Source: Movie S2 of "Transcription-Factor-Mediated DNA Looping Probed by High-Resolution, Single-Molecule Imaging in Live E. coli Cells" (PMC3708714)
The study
The authors label two sites on a piece of bacteriophage λ DNA, inserted in the E. coli chromosome, with two fluorescent colours and measure the distance between them in living cells, to study DNA looping by the λ repressor CI.

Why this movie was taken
It shows the control strain λΔOL. The two sites are about 2.3 kb apart along the DNA, and the operator OL is deleted so that CI cannot bridge OR and OL. TetR-EYFP binds three tetO sites next to OR; LacI-mCherry binds three lacO sites at the other end. Both proteins are made at very low levels, so not every site is labelled. Top left: EYFP, raw. Top right: mCherry, raw. Bottom, twice as large: overlay of filtered, background-subtracted EYFP (green) and mCherry (magenta) on inverted brightfield; overlap looks white. Live cells on an agarose pad, about 25°C. Ten consecutive 100 ms frames, 10 per second in real time, repeated 5 times in the file. Scale bar 2 µm in the overlay.

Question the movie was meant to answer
Where do the green and magenta spots lie relative to each other in these cells, and how does this change from frame to frame?

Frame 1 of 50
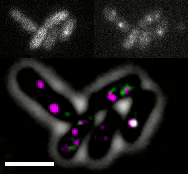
Each E. coli cell carries a stretch of λ DNA in its chromosome, and the experiment probes how far apart two points on it lie when no protein bridge holds them together. TetR-EYFP marks the end next to OR, and LacI-mCherry marks the other end, about 2.3 kb away. Normally, CI dimers on OR and OL bind each other and loop the intervening DNA; here OL is missing, so only DNA flexibility, supercoiling and nucleoid packing should set the separation. Stretched out, 2.3 kb would span nearly 0.8 µm, but in the cell it is probably folded to a fraction of that, so overlapping spots alone do not imply a loop.

The rightmost cell shows this: its EYFP and mCherry foci almost coincide, with mCherry extending slightly to one side. The leftmost cell has a strong mCherry focus and a weaker one but no matching EYFP focus, as expected if some tetO sites are unoccupied or their EYFP is dark. In the upper arm of the long, bent cell or cell pair, patchy EYFP lies beside mCherry. The faint specks elsewhere barely exceed the diffuse raw signal, probably unbound reporter plus autofluorescence, and may not be DNA sites. One frame cannot yet show motion.

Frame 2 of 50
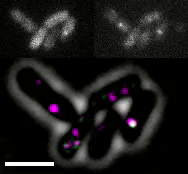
The labelled DNA hardly moves in 0.1 s, which helps separate bound reporters from the rest. The leftmost cell's strong mCherry focus stays in place, as expected for LacI-mCherry held on lacO: chromosomal loci in E. coli typically shift only tens of nanometres in this time, whereas unbound repressor can wander hundreds of nanometres or more and blur out. Its weaker focus fades, through bleaching, blinking, unbinding or noise.

In the rightmost cell, EYFP and mCherry still overlap, but each shifts by about 0.05 µm and their offset grows from about 0.03 to 0.07–0.09 µm. The 2.3 kb segment may have flexed or turned, though localization error with so few photons could do much of this. Without OL, this closeness reflects compact DNA, not a CI loop.

The upper arm's patchy EYFP has largely gone while both mCherry foci remain, so that patch is doubtful as a stable tetO site. In the lower arm, two mCherry foci about 0.4 µm apart persist, and the one nearer the pole gains overlapping EYFP while fainter specks beside it rearrange. One such overlap is weak evidence of a paired site.

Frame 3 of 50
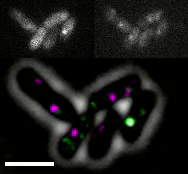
In the rightmost cell, the two ends of the λ segment now lie almost on top of each other in projection, 0.02–0.03 µm apart, as the whole pair moves. EYFP shifts by 0.1 µm or slightly more and mCherry by about 0.07 µm in the same general direction, so the locus seems to be carried along while the gap closes. The other cells' mCherry foci move less, which argues against stage drift. Tracked E. coli loci elsewhere move only about 0.06 µm in 10 s (PMC7522891), so a step this large probably includes localization error. Without OL, the approach needs no CI bridge. EYFP brightens while mCherry dims, which reports emitting fluorophores rather than distance, probably blinking, TetR-EYFP binding, or mCherry bleaching or unbinding.

LacI-mCherry stays on its site in the leftmost cell and on one site in the lower arm, as expected for chromosome-bound repressor. The leftmost cell's weaker focus also remains, so its fading in frame 2 was not a lasting loss. A faint EYFP speck about 0.2 µm from that cell's strong focus could be the OR end, but it must recur to count. The lower arm's second mCherry focus and polar specks have vanished, leaving diffuse EYFP patches, which further weakens their reading as paired sites.

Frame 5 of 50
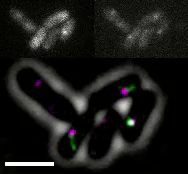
The two ends of the λ segment in the rightmost cell stay close without settling into one arrangement: nearly coincident at frame 3, they part to 0.08–0.10 µm at frame 4, then close partly to 0.06–0.07 µm at frame 5 as both foci move together by about 0.07 µm. mCherry now lies on a different side of EYFP from that at frame 2, so the segment may have turned as well as flexed. That fits unbridged DNA, though localization error remains possible.

The leftmost cell's strong mCherry focus holds through frame 4, then almost disappears within one 0.1 s step while its weaker focus dims but persists. With only a few LacI-mCherry on lacO, such a drop probably reports bleaching, blinking or unbinding, not DNA movement. The EYFP speck beside it did not recur, so it was probably not the OR end.

In the lower arm, mCherry persists while EYFP forms a streak about 0.5 µm long. This is not stretched λ DNA, because TetR-EYFP marks only tetO; unbound reporter or noise is likelier. In the upper arm, the steadier mCherry focus is lost at frame 5 while a faint speck about 0.6 µm away brightens, with irregular EYFP beside it, an uncertain pair.

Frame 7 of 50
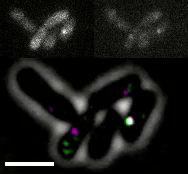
The rightmost cell's two λ DNA ends stay together through both 0.1 s steps. EYFP stretches slightly to one side at frame 6, then the foci overlap broadly again, mCherry offset by about 0.03–0.07 µm. Both also sit 0.06–0.1 µm from their frame 5 places in the same direction, so the locus may be moving as a unit while the segment flexes, though this is near localization error. mCherry brightens again, so its earlier dimming was not complete bleaching; blinking or LacI-mCherry rebinding fits better.

The leftmost cell's formerly strong mCherry focus likewise partly recovers at frame 6, about 0.1 µm from its place at frame 4, then weakens, which argues against the complete bleaching I allowed at frame 5. Its other focus nearly vanishes at frame 7.

In the lower arm, mCherry persists while the EYFP streak breaks into changing patches, supporting unbound reporter or noise. The upper arm's EYFP disappears, then faintly returns beside mCherry, so a dim tetO site remains possible. The middle cell's mCherry speck at frame 6 lies about 0.4 µm from the one at frame 5 and is gone at frame 7, too far and too brief for one lacO site.

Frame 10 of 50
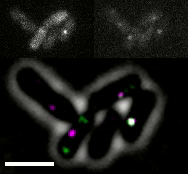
In the rightmost cell, the two ends of the λ segment complete one second of observation without drifting apart. At frame 8, EYFP dims and mCherry fringes it with a centre only 0.04–0.06 µm away; by frame 9 the foci coincide again, and at frame 10 mCherry protrudes only slightly. EYFP then recovers, so the dimming was probably blinking or exchange of TetR-EYFP, not loss of the site. The small, reversible offset suits compact DNA flexing with no CI bridge, though localization error could produce much of it.

The leftmost cell's two mCherry foci, about 1.1 µm apart, both return within about 0.15 µm of where they began, then the weaker fades again. They are probably two chromosomal copies of the locus with few fluorescent LacI each.

The lower arm's mCherry shifts only about 0.1 µm, while EYFP patches reappear roughly 0.7 µm away on either side. Pairing either would need almost fully extended DNA, so unbound reporter or noise is likelier. The upper arm's mCherry vanishes at frame 8 and reappears, ending about 0.2 µm away, a less secure lacO site than I implied. A weak EYFP speck overlaps it in the last exposure only, too briefly to call a pair.

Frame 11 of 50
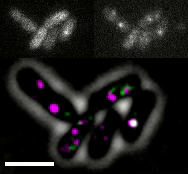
The cells have not changed in this step: the ten-frame recording has restarted, so LacI-mCherry's apparent surge is a return to time zero. Read in the true direction, the pair of frames shows the net result of about one second of imaging.

In the rightmost cell, both λ DNA ends stay within about 0.1 µm of each other, but mCherry begins on one side of EYFP and finishes slightly on the other. The unbridged segment may have turned or flexed, though so small a reversal is also within reach of localization error. The pair's net shift, about 0.1 µm in both channels, is larger than the reversal.

Diffuse mCherry falls in nearly all the cells while the leftmost cell's foci weaken, so bleaching probably contributes more than my earlier emphasis on blinking or rebinding suggested. The upper arm's final mCherry focus lies at least 0.3 µm from either initial one, further weakening it as a tracked lacO site.

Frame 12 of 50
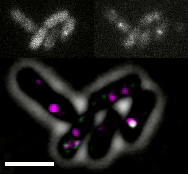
This is the recording's first 0.1 s step again, the one described at frame 2, so it adds no new sample of DNA motion and does not independently confirm the earlier offset.

Looked at again, the step does not single out one moving end. In the rightmost cell, EYFP at the OR end shifts by about 0.06 µm and mCherry at the lacO end by about 0.04 µm. Part of this is shared sideways movement, and part pulls them apart, opening the gap to 0.07–0.09 µm. The leftmost cell's strong mCherry focus barely moves, which argues against drift of the stage or of the whole mCherry channel. An unbridged segment could flex or turn in this way, but localization error remains a good alternative. That cell's weaker mCherry focus dims and appears to shift about 0.1 µm, as a centre estimated from few photons can.

The lower arm's second mCherry focus keeps about 0.4 µm from the first and gains overlapping EYFP. It was gone by frame 3, so it remains a doubtful pair.

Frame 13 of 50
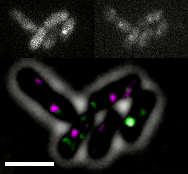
This is the second 0.1 s step of the same recording, already described at frame 3, so the closing of the gap is not a second event.

In the rightmost cell, both ends move in the same general direction, EYFP at the OR end by 0.1 µm or slightly more and mCherry at the lacO end by about 0.07 µm. The larger EYFP move closes the gap. Most of the step therefore looks like the locus moving as a unit, with a smaller change between its ends, as flexing of an unbridged segment could add. Each mCherry centre is less certain here because mCherry has dimmed, but two independently emitting labels would not usually err the same way. The opposite brightness changes are unlikely to report energy transfer, since closer approach should dim EYFP; independent blinking, binding or bleaching is simpler.

The upper arm deserves more credit than I gave it: one mCherry focus stays in place while the other breaks into a faint streak. The steady one was probably LacI bound to lacO that later bleached or unbound, and the final focus a different molecule.

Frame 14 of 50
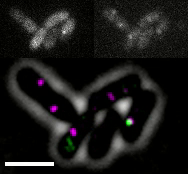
Still the same recording, now at its third 0.1 s step. In the rightmost cell, the two ends of the λ segment separate again in projection, to roughly 0.1 µm, so their near coincidence lasted for one exposure. EYFP at the OR end continues slightly the way it was going, by about 0.04 µm, while mCherry at the lacO end shifts 0.06–0.09 µm on a different line and shows on another side of EYFP than at the first step. With no OL for CI to bridge, nothing should hold the ends together, and thermal flexing or rotation could reopen the gap this quickly. But EYFP has dimmed, so its centre is less certain and localization error remains plausible. EYFP dimming as the foci separate is again the reverse of energy transfer.

The leftmost cell's weaker mCherry focus brightens about 0.1 µm from its last estimate, beside a steady strong one, so an apparent shift this size can occur within a single channel. Its neighbouring EYFP speck and the middle cell's mCherry vanish, probably unbound reporter or noise. The upper arm's steadier focus dims and elongates, making it a less secure lacO site.

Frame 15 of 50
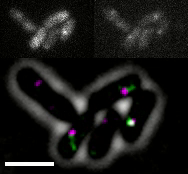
The rightmost cell's λ DNA ends stay close in this fourth 0.1 s step, already covered in the frame 5 note. Both ends move together by about 0.07 µm, so this is mostly movement of the locus as a unit, and a smaller relative shift closes the gap from about 0.09 to 0.065 µm. Unbridged flexing within a moving locus fits, as does localization error for the smaller change.

In the upper arm, the mCherry focus I called steady disappears, while a faint speck about 0.6 µm away brightens beside irregular EYFP. A chromosomal site could not jump that far in 0.1 s. Since the speck was already present, a second LacI-mCherry is likelier, although a repressor searching along DNA could cover that distance.

The leftmost cell's mCherry foci dim together, the stronger nearly vanishing and the weaker losing about half its brightness. Two independent blinks, or a brief focus change, are possible. The lower arm's mCherry barely moves, while its EYFP streak now reaches it, still weak evidence for a pair.

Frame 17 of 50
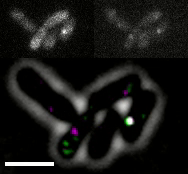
The two ends of the rightmost cell's λ segment close up and shift together during steps five and six of the same recording (also covered in the frame 7 note). Both foci move 0.06–0.1 µm the same way and end 0.03–0.07 µm apart. The lower arm's mCherry moves about as far in a nearly opposite direction along the same line, so stage drift is unlikely; nucleoid motion carrying the locus, or localization error, fits better. No OL bridge is needed. mCherry rebrightens there while the cells' diffuse mCherry fades, so blinking recovery or LacI-mCherry binding outpaces bleaching at this site.

The upper arm's new mCherry focus stays within 0.1 µm for three exposures, favouring bound LacI over the searching repressor I suggested. EYFP nearly vanishes, then returns about 0.2 µm away, still a tentative pair.

The middle cell shows mCherry in two successive exposures, but about 0.4 µm apart, then none. That is too far for one lacO site and suits noise or transiently bound LacI.

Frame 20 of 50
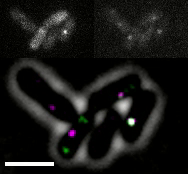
The rightmost cell's two λ DNA ends stay within about 0.06 µm through steps seven to nine, the last of this recording (also covered at frame 10). EYFP dims at step seven with mCherry fringing it, then the foci coincide and mCherry protrudes only slightly. These offsets are about the size of localization error, so no separate swing of the lacO end can be claimed. The pair also shifts together by about 0.08 µm over these steps, and its EYFP focus stands out more as the cell's diffuse EYFP fades, as expected if bleaching thins the unbound pool while TetR stays on tetO.

The upper arm's mCherry blinks off once, then returns. Its 0.2 µm displacement accrues in two shifts of roughly 0.1 µm, so one bound LacI-mCherry remains plausible. Its recurring EYFP neighbour, however, goes from about 0.2 to nearly 0.6 µm away, too close to full extension for a convincing pair. A weak EYFP speck instead overlaps the mCherry in the last exposure, but only there.

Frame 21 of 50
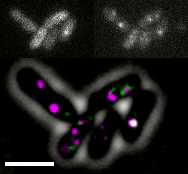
The cells themselves did nothing new here: the recording has restarted a second time, so mCherry's return is the bleached and blinking LacI-mCherry restored to time zero. As at frame 11, the pair of frames compares the start with the end of one second.

Over that second, the rightmost cell's EYFP focus shifts by about 0.1 µm, and the leftmost cell's stronger mCherry focus shifts nearly as much in nearly the same direction. A small common drift could contribute, but the diffuse EYFP of the cells moves by only about 0.03–0.04 µm, so drift explains a part rather than the whole. Nucleoid motion is still less secure over the whole second than in the steps I compared earlier. Such drift would not reverse the offset between the λ DNA ends, which still suits a flexing, unbridged segment or localization error.

In the lower arm, LacI-mCherry starts as one focus among several in a bright diffuse pool and ends as the clearest one, only about 0.1 µm away. Bleaching has probably thinned the unbound pool, strengthening its case as a lacO site.

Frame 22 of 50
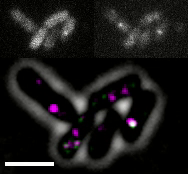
This is the recording's first 0.1 s step for the third time, so the λ DNA offers no new motion. In the rightmost cell, EYFP at the OR end and mCherry at the lacO end both shift by about 0.05 µm and part to 0.07–0.09 µm: flexing of the unbridged segment or localization error.

The lower arm's two mCherry foci keep their spacing of about 0.4 µm and shift together by roughly 0.05 µm, while the leftmost cell's strong focus barely moves. Shared nucleoid motion could carry two bound LacI-mCherry this way, but so small a shift may be chance. EYFP that overlaps the second focus was about 0.25 µm away one exposure earlier, so it is probably passing TetR-EYFP or noise rather than a stable OR end.

The middle cell starts with three mCherry specks and keeps only one, roughly in place. That one may be LacI bound briefly, but it is too faint to identify a lacO site.

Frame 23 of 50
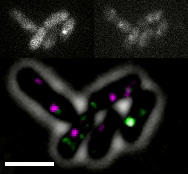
The rightmost cell's λ DNA adds no new motion, since this is the recording's second 0.1 s step for the third time. EYFP at the OR end again moves about 0.1 µm while mCherry follows by about 0.07 µm, so the locus moves as a unit and its ends close up. EYFP now protrudes very slightly on the side where mCherry had stuck out, but mCherry is too dim to show that the ends truly crossed. That cell also shows a faint EYFP speck about 0.6 µm from the locus, without mCherry, probably transient TetR-EYFP binding or noise.

In the lower arm, the second mCherry focus and its overlapping EYFP vanish together, as do the polar mCherry specks. Independent bleaching would rarely do this, so brief reporter encounters, noise or movement out of focus are likelier than a lost locus. The middle cell's remaining mCherry speck holds within about 0.05 µm over this step and has stayed roughly in place for three exposures, which slightly favours LacI-mCherry briefly bound to DNA over noise.

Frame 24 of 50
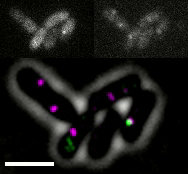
The rightmost cell's λ DNA replays the recording's third 0.1 s step, so the reopening to roughly 0.1 µm is not new evidence of motion. mCherry at the lacO end shifts most, by 0.06–0.09 µm, and shows on one side, while EYFP at the OR end dims and moves only about 0.04 µm, as flexing of an unbridged segment or localization error would allow.

The lower arm helps separate bound from unbound reporter. Its LacI-mCherry stays compact and shifts only about 0.05 µm, while its scattered EYFP patches gather into one irregular patch about 0.5 µm long. TetR-EYFP on one tetO array should instead give a spot near the optical limit, roughly 0.25 µm wide. This patch lies where the cell's diffuse EYFP is brightest, so it is probably unbound TetR-EYFP and photon noise, the start of the streak described earlier.

The upper arm's second mCherry streak shrinks to a faint speck about 0.1 µm away, still too dim to identify as a lacO site.

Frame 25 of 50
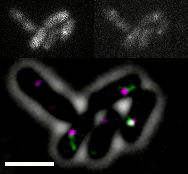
The rightmost cell's λ DNA replays the recording's fourth 0.1 s step. Both ends again move about 0.07 µm together, and a smaller relative shift partly closes the gap, as unbridged flexing or localization error would allow.

The other cells show which changes belong to individual reporters. The leftmost cell's two mCherry foci dim together, but the lower arm's focus stays bright and the upper arm's speck brightens within about 0.07 µm of its place. That makes the whole-field focus change I allowed at frame 15 unlikely; independent blinking, or tilting of that cell's nucleoid, fits better. Its foci also shift by about 0.1 µm the same way, opposite to the rightmost cell's pair, so the pair's move is not stage drift, though the leftmost foci are too dim to place well.

The upper arm's EYFP appears on both sides of its mCherry, which one tetO array could not do. In the middle cell, new mCherry and EYFP specks lie about 1.4 µm apart, beyond the segment's full 0.8 µm length, so they cannot be its two ends.

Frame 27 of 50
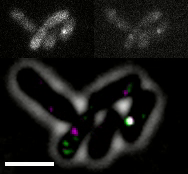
The rightmost cell's λ DNA replays steps five and six, so it adds no new motion, but taken singly the steps behave differently. In the first, EYFP at the OR end elongates slightly to one side and its centre approaches mCherry at the lacO end, leaving only 0.01–0.04 µm between them. In the second, both move about 0.06 µm the same way, mCherry leading slightly, and stay within 0.03–0.07 µm. The closing-up belongs mainly to step five and the shared shift to step six. Flexing of the unbridged segment, then carriage of the whole locus by the nucleoid, would do this, though localization error could too.

That cell also holds a faint EYFP speck about 0.6 µm from the locus and within roughly 0.15 µm of one place for two exposures. A speck stood in the same place at frame 23, so it recurs after two exposures without it. It might be TetR-EYFP on a second chromosomal copy, but no mCherry recurs beside it, so transient binding or noise is likelier.

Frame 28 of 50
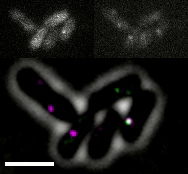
The rightmost cell's λ DNA replays step seven, with its two ends still within about 0.05 µm. LacI-mCherry fringes the dimmer EYFP on two sides, so this view does not show a clear displacement of the lacO end. Segment motion during the exposure could broaden the mCherry, but sparse photons are an equally good explanation. That cell's faint EYFP speck disappears again, so the case for a second chromosomal copy stays weak.

In the leftmost cell, both mCherry foci brighten within about 0.05 µm of where they were last seen, about 1.1–1.2 µm apart. Such recovery fits LacI-mCherry blinking or rebinding at two stable lacO sites. Because the rightmost cell's mCherry dims meanwhile, a whole-field refocus is unlikely; tilting of one nucleoid remains possible.

In the lower arm, mCherry stays compact and shifts under 0.1 µm while the polar EYFP patches nearly vanish, again separating bound LacI from probably unbound TetR or noise.

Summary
In this strain, TetR-EYFP marks the OR end and LacI-mCherry the other end of a 2.3 kb λ segment. With OL deleted, CI cannot bridge OR and OL, so DNA flexibility, supercoiling and nucleoid packing probably set their separation. The file repeats one second of real time five times.

In the rightmost cell, both ends stay within 0.1 µm. They lie about 0.03 µm apart at 0 s, 0.07–0.09 at 0.1 s, 0.02–0.03 at 0.2 s, 0.08–0.10 at 0.3 s and 0.06–0.07 at 0.4 s, then at most about 0.07 to 0.9 s. The side on which mCherry lies also changes. Much of the movement is shared: along one direction both foci step together by up to about 0.1 µm. Unbridged DNA flexing inside a moving locus fits; localization error contributes.

Elsewhere, the clearer LacI-mCherry foci mostly stay within 0.15 µm but brighten and dim, while diffuse signal fades through bleaching. The leftmost cell's stronger focus nearly vanishes at 0.4 s, then partly recovers. Most EYFP patches rearrange within 0.1–0.2 s, as unbound reporter or noise would.

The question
The movie answers this partly. Only the rightmost cell gives a credible pair throughout: EYFP and mCherry overlap, with a changing offset of at most about 0.1 µm (frames 1–10; repeats add nothing). Frames 2–4 show the offset, near coincidence and reopening most clearly.

The leftmost cell has mCherry without lasting EYFP; the lower arm keeps one mCherry focus beside unstable EYFP; the upper arm's pairing is doubtful; the middle cell has only transient specks. Incomplete labelling may explain unpaired foci.

Separations from the raw and the filtered images differ by up to about 0.035 µm, so changes between 0.03 and 0.09 µm are probably real but only just. In another movie of this strain (Movie S3), one pair ranges from about 0.02 to 0.26 µm apart, mean 0.12, so this close pair does not stand for all unbridged DNA. Overlap alone cannot distinguish unlooped from looped DNA.

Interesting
1. The leftmost cell holds two LacI-mCherry foci about 1.1 µm apart, which recur near the same places (frames 1, 8), one on each side of a dip in the cell's diffuse reporter. They are probably two replicated copies of the locus in a cell that may be preparing to divide; moderate confidence. Labelling a neighbouring locus with an independent marker would test this, and IPTG should release LacI if it is bound at lacO.

2. The rightmost pair repeatedly moves as a unit, by about 0.07–0.1 µm at frames 2–3, back by about 0.07 at frames 4–5, and by about 0.06 at frames 6–7. The leftmost or lower arm's mCherry moves oppositely in the last two, and diffuse signal hardly shifts, so stage drift is unlikely. Two independent labels agreeing favours motion of the locus over localization error, but tracked loci elsewhere move only about 0.06 µm in 10 s (PMC7522891), so confidence is low to moderate. Longer tracking with fiducial beads, and with fixed cells to measure error, would test it.

3. The balance of the two reporters differs between cells (frames 1–3). The middle and leftmost cells have roughly half the diffuse EYFP of the others but similar mCherry, and the only lasting EYFP focus lies in the cell with the most EYFP relative to mCherry. At such low production, TetR-EYFP and LacI-mCherry levels may vary independently, so some cells may have too little TetR to fill tetO. I am fairly sure of the difference, less of the cause: autofluorescence contributes. Counting molecules in many cells, with unlabelled controls, would test whether reporter number predicts site labelling.

